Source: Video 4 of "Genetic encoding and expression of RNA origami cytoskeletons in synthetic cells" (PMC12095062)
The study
The authors design RNA strands meant to fold into tiles while being transcribed, and test whether such tiles can be made from a DNA template inside giant unilamellar lipid vesicles (GUVs), as building parts for synthetic cells. No living cells are filmed.

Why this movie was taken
It follows GUVs after nucleotides (rNTPs, 4 mM) are added outside, at 37 °C. The GUVs were loaded with DNA template for the iSpi tile, T7 RNA polymerase and the pore protein α-haemolysin, through which small molecules such as salts, dye and rNTPs can pass. Blue: GUV membrane (DiD dye). Orange: DFHBI-1T dye, which fluoresces when bound to the iSpinach aptamer carried by the tile RNA. Confocal time-lapse, one merged panel, 100 frames. The printed clock runs from 00:00 to 03:18, read as hours:minutes (about 2 min per frame); the caption says 4 h. Scale bar 20 µm.

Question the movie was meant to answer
Does the orange signal change after rNTPs are added, when, and where relative to the vesicles?

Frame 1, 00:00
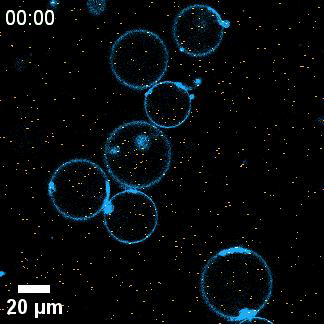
These giant vesicles are cell-sized reaction compartments, each a lipid membrane (marked by DiD) enclosing DNA template for the iSpi tile and T7 RNA polymerase. The polymerase has its template but needs rNTPs, which are supplied outside and should enter through α-haemolysin pores. These pores are wide enough for nucleotides and dye, but should hold back polymerase, template and long folded RNA. If transcription starts, each RNA should fold as it emerges, and its iSpinach aptamer should bind DFHBI-1T and hold it rigid, making it fluoresce. The experiment therefore tests whether feeding from outside switches on RNA synthesis inside. The dye reports folded aptamer, not directly whether whole tiles have formed or assembled.

At 00:00 the system looks essentially unstarted. DFHBI-1T signal is only isolated specks, similarly sparse inside and outside the vesicles, as expected from detector noise and weakly fluorescent free dye, so no RNA accumulation is detectable. The membranes are intact, round and roughly 30–45 µm across, several touching without having merged. Thick DiD-rich patches and small attached or enclosed bodies are probably excess lipid or smaller vesicles left from preparation. Pores, polymerase and template are unlabelled, so their amounts in each vesicle, which could make responses differ, cannot be seen.

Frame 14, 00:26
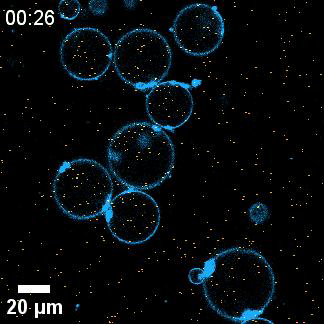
Transcription is probably already under way. Averaged over the resident lumens, DFHBI-1T signal has climbed from close to the medium's level to about three times it by 00:20–00:26, while the medium has not changed. In any one vesicle the specks are still too few to show this. The rise is gradual from the first minutes with no clear dead time, so rNTPs probably reach the polymerase quickly enough for folded iSpinach RNA to start building up almost at once, held in by the membrane. Bulk T7 reactions read out with iSpinach also brighten linearly with time (PMC10991154).

The compartments are holding up: vesicles stay round, keep their size and do not fuse where they touch, so adding rNTPs caused no obvious osmotic swelling, collapse or rupture. DiD-rich lipid clumps shift around the membranes and come and go from the focal plane, as loosely attached material on a fluid bilayer would. Another large vesicle drifted in beside the upper group within the first 8 min and stayed, probably by settling rather than growth. A vesicle about 10 µm across reaches a lipid clump on the large lower vesicle by 00:10 and is often seen there afterwards.

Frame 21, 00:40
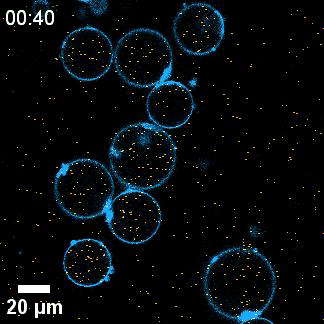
The vesicles now very probably contain some folded iSpi RNA. On average the resident lumens hold nearly four times as many DFHBI-1T specks as the medium, up from about three times near 00:26, and the medium itself has not changed. Free dye passing through pores should only even out across the membrane, so an excess inside fits dye held by iSpinach on RNA too large to leave. The signal is still sparse, and scattered through the lumen with no clear rim or cluster, so it says nothing yet about tile assembly.

A vesicle that drifted in below the lower group by 00:38 arrived already among the most speckled, so it probably began transcribing elsewhere. Its neighbours look weaker to varying degrees, perhaps because pore, polymerase or template loading differs, though counts are too low to rank them.

Membranes remain intact and unfused. The small vesicle on the large lower one shifts back and forth around it with a lipid clump, suggesting a mobile tether on fluid bilayer.

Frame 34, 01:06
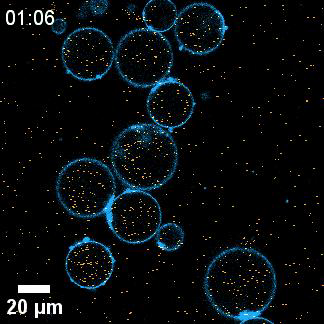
The vesicles are now clearly transcribing, or at least filling with folded iSpinach RNA. Since 00:40 the DFHBI-1T signal averaged over the resident lumens has risen by about half, to roughly five times that of the medium, which has hardly changed. Single lumens flicker at these low counts, but the average climbs steadily, as expected if polymerase and template work at a constant rate where they are enclosed.

The vesicle that arrived late is the most speckled. Its specks crowd toward one side at 01:02 but are spread out again by 01:06, which chance could explain, so this is not evidence of lasting tile assembly. A compact patch of signal outside the upper vesicles, seen only at 00:52, was probably a drifting aggregate.

A vesicle about 21 µm across, with no more signal than the medium, comes to the upper-left vesicle by 00:50 and slides toward its top. It is probably the same one that lodges between two upper vesicles at the top edge by 01:02, still nearly empty. A smaller vesicle passes around the late arrival and is gliding along the rim of the neighbour above it at 01:04–01:06, without fusing. The large vesicles keep their size.

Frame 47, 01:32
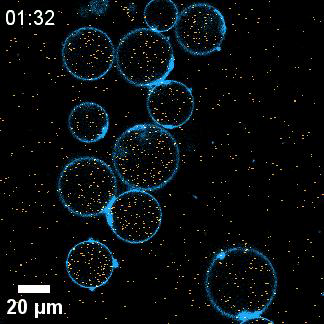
Transcription continues in most vesicles, with folded iSpinach RNA accumulating steadily and no sudden switch-on. Since 01:06 the DFHBI-1T signal averaged over the resident lumens has grown by about a quarter, to some six times that of the medium. Frame-to-frame flicker in one vesicle hides a gain of this size, but it is plain across all of them. The late arrival remains the densest on average, followed by the vesicle touching the large central one from below, so output probably differs between vesicles, perhaps through unequal loading with pores, polymerase or template. The signal fills the lumens without a lasting rim or cluster, as expected for dispersed RNA, though small assemblies would be unresolved.

The small vesicle passing along the neighbour's rim has left it by 01:08 and drifts away through the medium at 8–14 µm/min, so any adhesion was weak. By 01:32 a vesicle about 24 µm across has drifted in between the groups at roughly 24 µm/min, its lumen about as speckled as several residents. The newcomers move in much the same direction, which points to a gentle current in the bath. The large membranes stay intact and unfused while their lipid clumps rearrange.

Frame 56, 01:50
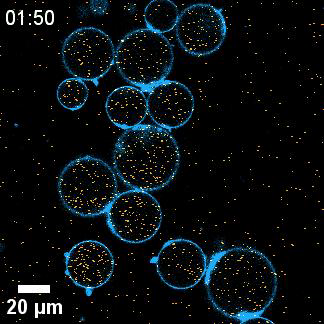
Transcription continues: the DFHBI-1T signal averaged over the resident lumens is still climbing, now to nearly seven times that of the medium, so folded iSpinach RNA keeps accumulating at about the same pace. Two newcomers, about 20 and 31 µm across, have drifted against or close beside larger vesicles by 01:50 and already hold several times more signal than the medium, so the response extends to vesicles from outside the field.

Output varies between vesicles. The late arrival is the densest. The large lower vesicle is among the weakest responders, yet well above the medium, whereas the small one at the top edge stays at about the medium's level, perhaps through lacking pores, template or polymerase. The 24 µm vesicle is probably the one wedged into the upper group since 01:36, and it resembles its neighbours.

Signal remains dispersed without a lasting rim or cluster. Contacting membranes stay round and unfused, probably adhering through their shifting lipid deposits. The 31 µm newcomer faces a DiD-rich patch that the large lower vesicle already carried, across a gap of about 3 µm.

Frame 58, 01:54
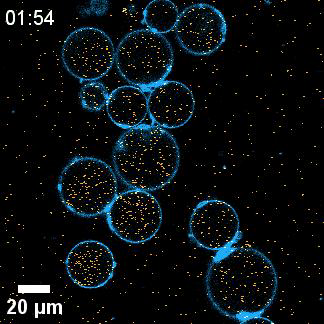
Transcription continues: over these four minutes the DFHBI-1T signal averaged over the resident lumens edges up, although the gain is too small to see in most single vesicles. The vesicle touching the large central one from below is denser at both 01:52 and 01:54, but two frames are too few to call this faster synthesis. The inside-outside contrast holds, consistent with folded iSpinach RNA retained by intact membranes.

The clear change is mechanical. The 31 µm newcomer travels about 48° around the large lower vesicle, keeping near-constant spacing, while DiD-rich lipid stays between them. The lipid appears to be the patch the large vesicle already had, with its small satellite vesicle alongside, so the newcomer was probably captured by it. That fits a deformable lipid bridge that lets fluid membranes slide or roll without fusing. The 20 µm newcomer crosses to the wedged vesicle, and its smaller, grainy outline probably reflects a shift in height rather than shrinkage.

At the top, a small speck cluster appears outside the vesicles beside faint DiD haze, perhaps a drifting RNA-bearing lipid aggregate or an out-of-focus vesicle.

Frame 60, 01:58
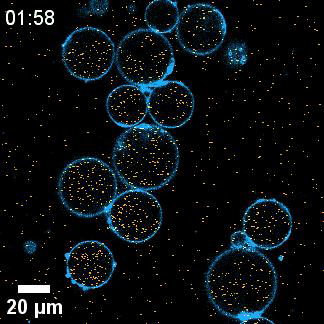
Transcription shows no measurable step in these four minutes: DFHBI-1T specks rise and fall in single lumens, and the large central vesicle looks denser at 01:56 but has dropped back by 01:58. The vesicle touching it from below has now stayed dense since 01:52, so its higher content of folded iSpinach RNA looks real, perhaps from better loading. The medium stays sparse, so membranes still hold the RNA in.

The 31 µm vesicle swings almost 50° further around its larger neighbour at an even pace of about 12° per minute and near-constant spacing. This supports a fluid lipid bridge, with gentle flow probably pushing it along. The DiD-rich bridge looks slimmer as it moves. A vesicle about 10 µm across sits in the crook; it is probably the satellite the large vesicle has carried on its lipid patch, now moving with the bridge. Neither membrane fuses or leaks visibly.

The 20 µm newcomer has left by 01:56, so its contact was weak. The outside speck cluster has also vanished, favouring a drifting aggregate. A grainy, speckled body appears beside the top-right vesicle at 01:58, probably another vesicle out of focus. The late arrival gains several DiD-rich knobs, probably lipid moving into focus.

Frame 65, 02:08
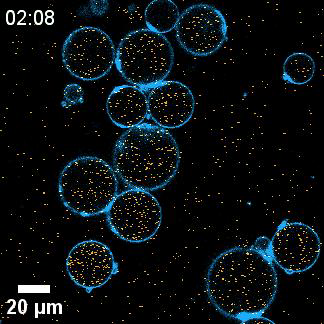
Transcription shows no step over these ten minutes. Single lumens flicker by more than the small average gain: the large central vesicle looks dense at 02:00, then less so. The late arrival ends as the densest and the small vesicle at the top edge stays near background, so the differences in RNA output between vesicles are holding up, while the signal remains spread through the lumens.

The orbiting 31 µm vesicle brakes. It swings roughly 15° around its neighbour in the first two minutes but under 2° in the last, at constant spacing, with the 10 µm satellite and DiD-rich bridge carried along. It moved fastest when it lay sideways to the direction in which free vesicles drift, and it slows as it comes round to the downstream side. That is how a body held by a sliding tether behaves in a steady current, like a weathervane, so the flow need not have faded. A lipid knob on its far side moves against the orbit from 02:04, so that deposit is probably sliding over a fluid bilayer rather than marking simple rolling.

A vesicle of about 20 µm drifts past at some 24 µm/min, its lumen more speckled than the medium. A grainy body that entered at the field's edge by 02:02 drifts in below the upper-left vesicle and resolves into a small ring, probably by moving into focus.

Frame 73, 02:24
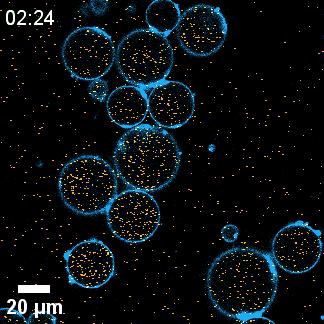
Transcription continues, with no abrupt step: across the resident lumens the DFHBI-1T signal gains roughly 15% on average over this quarter of an hour. The late arrival and the vesicle touching the large central one from below end with the densest signal, and the small top-edge vesicle still holds almost none. This persistence over many frames favours real differences in folded iSpinach RNA, perhaps from uneven loading. Single lumens still flicker, the medium stays sparse, and no lasting rim or cluster forms.

The orbiting 31 µm vesicle has stopped against its neighbour, on the downstream side. A drifting 10 µm vesicle shows that the bath still flows, so the 31 µm vesicle has probably reached the point where the current no longer pushes it sideways. Its DiD-rich knobs still change position although its centre barely moves, which fits sliding lipid, though spinning in place is possible. The satellite in the crook has blurred out of view by 02:22, probably leaving focus. The similar vesicle drifting past at 02:22–02:24 approaches from the opposite side of the large lower vesicle, so it is probably a different one.

The small vesicle beneath the upper-left one touches it by about 02:14, creeps along its underside and then stalls, suggesting weak adhesion without fusion.

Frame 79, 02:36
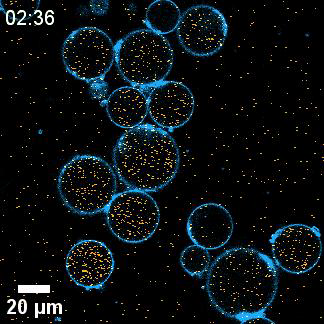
Transcription output clearly differs between vesicles: a newcomer about 28 µm across shares the same bath, yet its DFHBI-1T signal is only about twice the medium's, against seven to eight times for the average resident, and stays low through its passage. Like the small top-edge vesicle, it argues that being enclosed by a membrane does not by itself create the signal. It probably lacks enough pores, polymerase or template; the images cannot say which. The late arrival, in contrast, ends the densest, consistent with retained folded iSpinach RNA, though most lumens gain too little in twelve minutes to stand out from flicker and none forms a lasting rim or cluster.

The newcomer travels with an 18 µm partner at a fairly steady 11 µm/min past the late arrival. The pair turns while staying joined, until the partner comes within about 2–3 µm of the large lower vesicle, suggesting adhesion carried by flow. The free 10 µm vesicle drifts out of the field the same way, so a common current probably carries them all. The 31 µm vesicle stays on the downstream side of its neighbour, where this flow would be expected to hold it.

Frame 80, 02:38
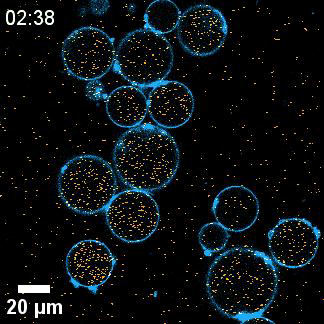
The pair is pushed past the large lower vesicle instead of being caught by it. The partner skirts about 30° around that membrane with a gap of roughly 2–4 µm, so they probably do not adhere. Both vesicles still travel at about 10 µm/min and stay in contact while the pair turns about 15°. The partner's DiD-rich knob turns the same way, which fits two vesicles stuck together and rotating in a flow, or lipid sliding over the membrane.

The 31 µm vesicle also shifts, about 6° around its neighbour at unchanged spacing: its lipid bridge keeps it attached but lets it slide, probably as the flow bends around the passing pair.

Transcription shows no measurable step. The sparse newcomer's lumen gains a few DFHBI-1T specks and the large lower vesicle looks denser, but both changes are within flicker. The late arrival remains among the densest, so the differences in folded iSpinach RNA persist.

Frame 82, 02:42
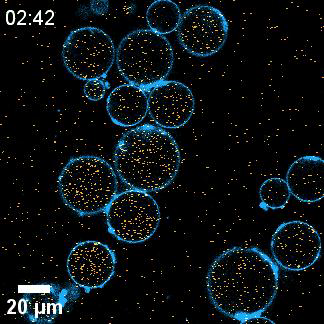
The drifting pair clears the large lower vesicle without sticking, confirming that they did not adhere. The current on them probably strengthens or shifts: they speed up from roughly 10 to 14 µm/min, and their axis turns only about 5° in the first two minutes but about 25° in the next. The partner's DiD-rich knob and the newcomer's thick patch turn mostly in the first step, then hardly at all, so the pair is not simply rotating as a rigid body. The vesicles probably roll against each other, or lipid slides over their fluid membranes.

The 31 µm vesicle rocks about 3° one way around its neighbour and 7° back, at unchanged spacing, as a flexible lipid bridge should allow.

Transcription shows no measurable step. The late arrival and the vesicle below the large central one remain among the densest in DFHBI-1T specks, and the newcomer stays sparse. A blurred DiD-rich body beside the late arrival is probably an out-of-focus vesicle or lipid aggregate passing nearby.

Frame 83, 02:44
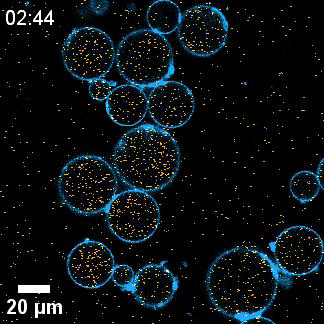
The current carries a new pair of vesicles in beside the late arrival. One about 27 µm across, with DiD-rich lipid on both sides, is joined to a 13 µm vesicle that touches, or nearly touches, the late arrival without visible fusion. The blurred body nearby at 02:42 has vanished, so it may be this pair brought into focus. That would need 20–30 µm/min or more, faster than the outgoing pair, so the link is uncertain. The late arrival's DiD-rich knobs also change sides, as if its lipid slid or the vesicle turned.

The outgoing pair is leaving the field still joined, back at roughly 10 µm/min. The 31 µm vesicle slides another 5° or so around its neighbour at constant spacing, and a DiD haze, probably its neighbour's satellite vesicle, returns beside the lipid bridge. The small vesicle under the upper-left one shifts about 4 µm and now reaches the wedged vesicle, so its adhesion had only paused it.

Transcription shows no measurable step. The late arrival stays dense in DFHBI-1T specks. The new 27 µm lumen holds less than half as much, but about as much as the weaker residents, so it has probably been transcribing too.

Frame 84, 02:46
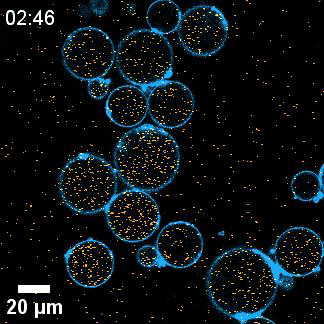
The flow lifts the newly arrived pair off the late arrival, so that contact was weak or never made. The 13 µm vesicle moves away at about 10 µm/min while its 27 µm partner swings faster, at about 15 µm/min, turning the pair's axis roughly 35–40°. Their spacing is unchanged and a DiD-rich clump stays in the crook between them, which fits a lipid bridge that holds them together. The larger partner now lies about 4 µm from the vesicle beneath the large central one, not visibly fused.

The flow is probably uneven: the outgoing pair has nearly stalled at the field's edge, although its lipid knobs still shift. The small vesicle under the upper-left one has also slipped back from the wedged vesicle, so that touch was brief.

Transcription shows no clear step. The 27 µm lumen, now with a sharper outline, holds a middling DFHBI-1T signal, about seven times the medium's and similar to the large lower vesicle's. The late arrival and the vesicle beneath the central one hold roughly twice as much, so folded iSpinach RNA differs between vesicles rather than being simply present or absent.

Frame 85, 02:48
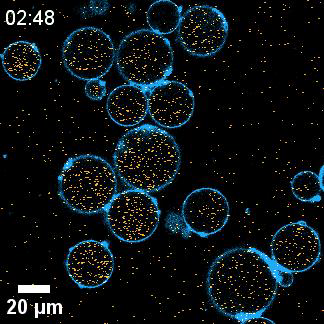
The current is carrying vesicles with different RNA contents through the same bath. A newcomer about 24 µm across enters beside the upper-left vesicle with a lumen as dense in DFHBI-1T specks as the late arrival, while the 27 µm vesicle, though crisply outlined, holds less than half as much. Both share the outside rNTPs, so uneven loading with pores, polymerase or template remains the likeliest reason for unequal folded iSpinach RNA. The resident lumens look a little denser on average than at 02:46, but one frame cannot separate this from flicker.

The 27 µm vesicle and its partner move off at about 13 µm/min, and their axis barely turns this time. The partner blurs into a haze while the DiD-rich clump stays between them, so the pair has probably tilted out of the focal plane rather than the partner bursting.

The 31 µm vesicle slides about 5° back around its neighbour at constant spacing. A 9–10 µm vesicle resolves in their crook, probably the large vesicle's satellite coming back into focus, now on the other side of the bridge. The pair at the field's edge stays stalled, supporting uneven flow or local adhesion.

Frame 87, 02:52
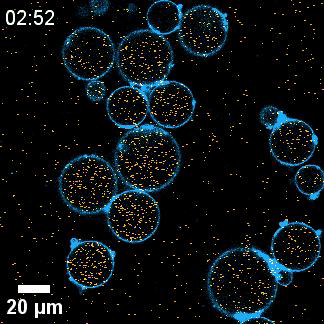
The bath current strengthens. The 27 µm vesicle accelerates from about 15 to 19 µm/min with its smaller partner, which comes back as a blurred ring behind a thick DiD-rich bridge. This confirms that the partner left focus rather than burst. Their axis turns about 40°, then 30–35°, at constant spacing, so the bridge holds under faster flow. The dense newcomer probably moves the same way at about 17 µm/min and leaves the field by 02:52. In contrast, the vesicle remaining at the field's edge creeps only about 1–1.5 µm/min, so something probably still anchors it.

The 31 µm vesicle swings about 3–4° around its neighbour and back. On the late arrival, the upper and lower lipid knobs appear to move around the rim in opposite senses, favouring sliding lipid over whole-vesicle rotation.

Transcription shows no measurable step. The 27 µm lumen keeps the same middling DFHBI-1T signal as at 02:48 while it speeds up and turns, so its content of folded iSpinach RNA looks stable. The late arrival stays dense and the small top-edge vesicle nearly empty.

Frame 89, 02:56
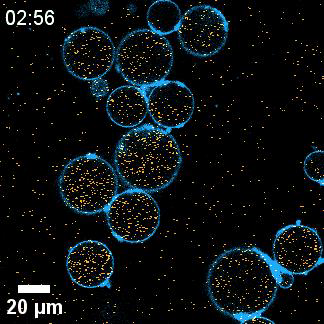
The bath current clears the 27 µm vesicle and its partner from view by 02:54. If they stayed in the focal plane, the larger vesicle moved at least about 17 µm/min, so the flow has not slackened. The vesicle at the field's edge now moves too, from about 1.5 to nearly 4 µm/min, so whatever held it was probably a weak adhesion that is giving way.

The 31 µm vesicle slides only about 4° around its neighbour, then slightly back, at constant spacing. DiD-rich lipid keeps rearranging on vesicles that stay put: a knob on the right-hand vesicle of the wedged pair appears to travel around its outer side to its underside, near the large central vesicle, and the late arrival goes from several knobs to one. This fits lipid sliding over fluid membranes, or turning vesicles.

Transcription shows no measurable step in so short an interval. The central vesicle's DFHBI-1T specks are spread evenly from top to bottom at 02:56, as expected for dispersed RNA; the late arrival stays dense and the small top-edge vesicle nearly empty.

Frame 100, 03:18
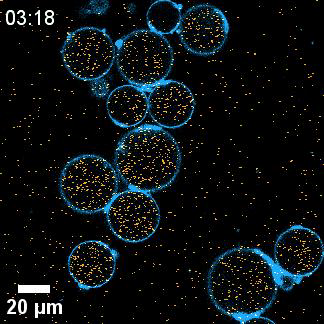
The vesicles are still accumulating folded iSpinach RNA as the recording ends. Averaged over the eight large vesicles present since early on, DFHBI-1T signal is about a tenth higher at the end than around 02:50, and each of them has gained. Single lumens flicker by more than this: the 31 µm lumen goes from sparser to dense within two minutes (03:08–03:10). The late arrival is the exception. It has stayed near the same level since about 02:35, and the vesicle beneath the large central one has caught up with it, so synthesis there may be slowing from failing polymerase or used-up rNTPs, or dye bleaching may balance it.

Most lumens now hold roughly six to thirteen times the medium's signal, the small top-edge vesicle stays near the medium's level, and no lasting rim or cluster forms. This supports slow, uneven synthesis in intact compartments, with RNA retained; it cannot show tile assembly.

The current still brings vesicles through, including a densely speckled one about 25 µm across at 03:00. The 31 µm vesicle slides about 5° around its neighbour by 03:04, then drifts partly back, while the late arrival's lipid knobs keep relocating: the membranes remain fluid and unfused.

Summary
Each vesicle is designed to work as a fed reactor. rNTPs from outside should enter through α-haemolysin pores and let T7 RNA polymerase transcribe the iSpi template. The RNA's iSpinach aptamer then lights up DFHBI-1T and, being too large for the pores, should stay inside. At 00:00 the lumens were nearly as sparse in signal as the medium. Averaged over the large resident vesicles, the excess inside was about threefold by 00:20–00:26, nearly fourfold by 00:40, fivefold by 01:06 and roughly ninefold at 03:18. The rise was close to linear from the first minutes to the end, with no step and no general plateau, although flicker hides it in single vesicles. Only the vesicle that arrived at 00:38 levelled off, from about 02:35. Output was unequal: the small top-edge vesicle stayed near the medium's level. Resident membranes kept their size and did not visibly fuse or burst, while lipid deposits moved around them and a bath current carried other vesicles past.

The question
Yes: the DFHBI-1T signal rises after rNTP addition, measurably within the first 20–26 min when vesicles are averaged, visibly by about 00:40, and it is still rising at 03:18. It rises inside most vesicles, spread through the lumen, with no lasting rim or cluster. The medium stays sparse, rising only about one and a half fold. Comparing 00:00 with 01:06, 01:50, 02:24 and 03:18 shows this best. The movie answers when and where clearly. It answers why only partly: folded iSpinach RNA made inside is the likely cause, and the nearly empty top-edge vesicle shows that enclosure, dye or imaging drift alone does not create the signal, but no vesicles without rNTPs, pores or template are shown for comparison. It cannot show whether tiles formed or assembled.

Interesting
1. Vesicles sharing one bath differ in output. Resident lumens end at roughly six to thirteen times the medium, whereas the top-edge vesicle stayed nearly empty from 01:02 to 03:18 and a 28 µm one passing at 02:30–02:42 held only two to three times the medium's signal. I am confident of the difference, unsure of its cause: pores, polymerase or template. Labelling polymerase and template, and adding a small pore-permeant tracer, would separate these.

2. The rise is nearly straight and traces back to about the start, so no long delay is seen. Steady synthesis explains it, as in bulk T7 reactions read out with iSpinach (PMC10991154), but a constant trickle of rNTPs through pores could too. I am confident of the shape, not of what sets the rate. Varying α-haemolysin, or enclosing rNTPs from the start, with calibrated intensity measurements would test it.

3. A lipid-rich contact appears to act as a sliding tether. The 31 µm vesicle met a lipid patch on a larger one at about 01:50, swung about 130° around it by 02:10 and stopped on the downstream side, speeding up and slowing as a weathervane would in a steady current; it then stayed attached, rocking by a few degrees. I am fairly confident of attachment without visible fusion and of the role of flow, less so that the lipid forms a continuous bridge. Photobleaching DiD at the contact, mixing differently dyed vesicles and reversing the flow would test this.

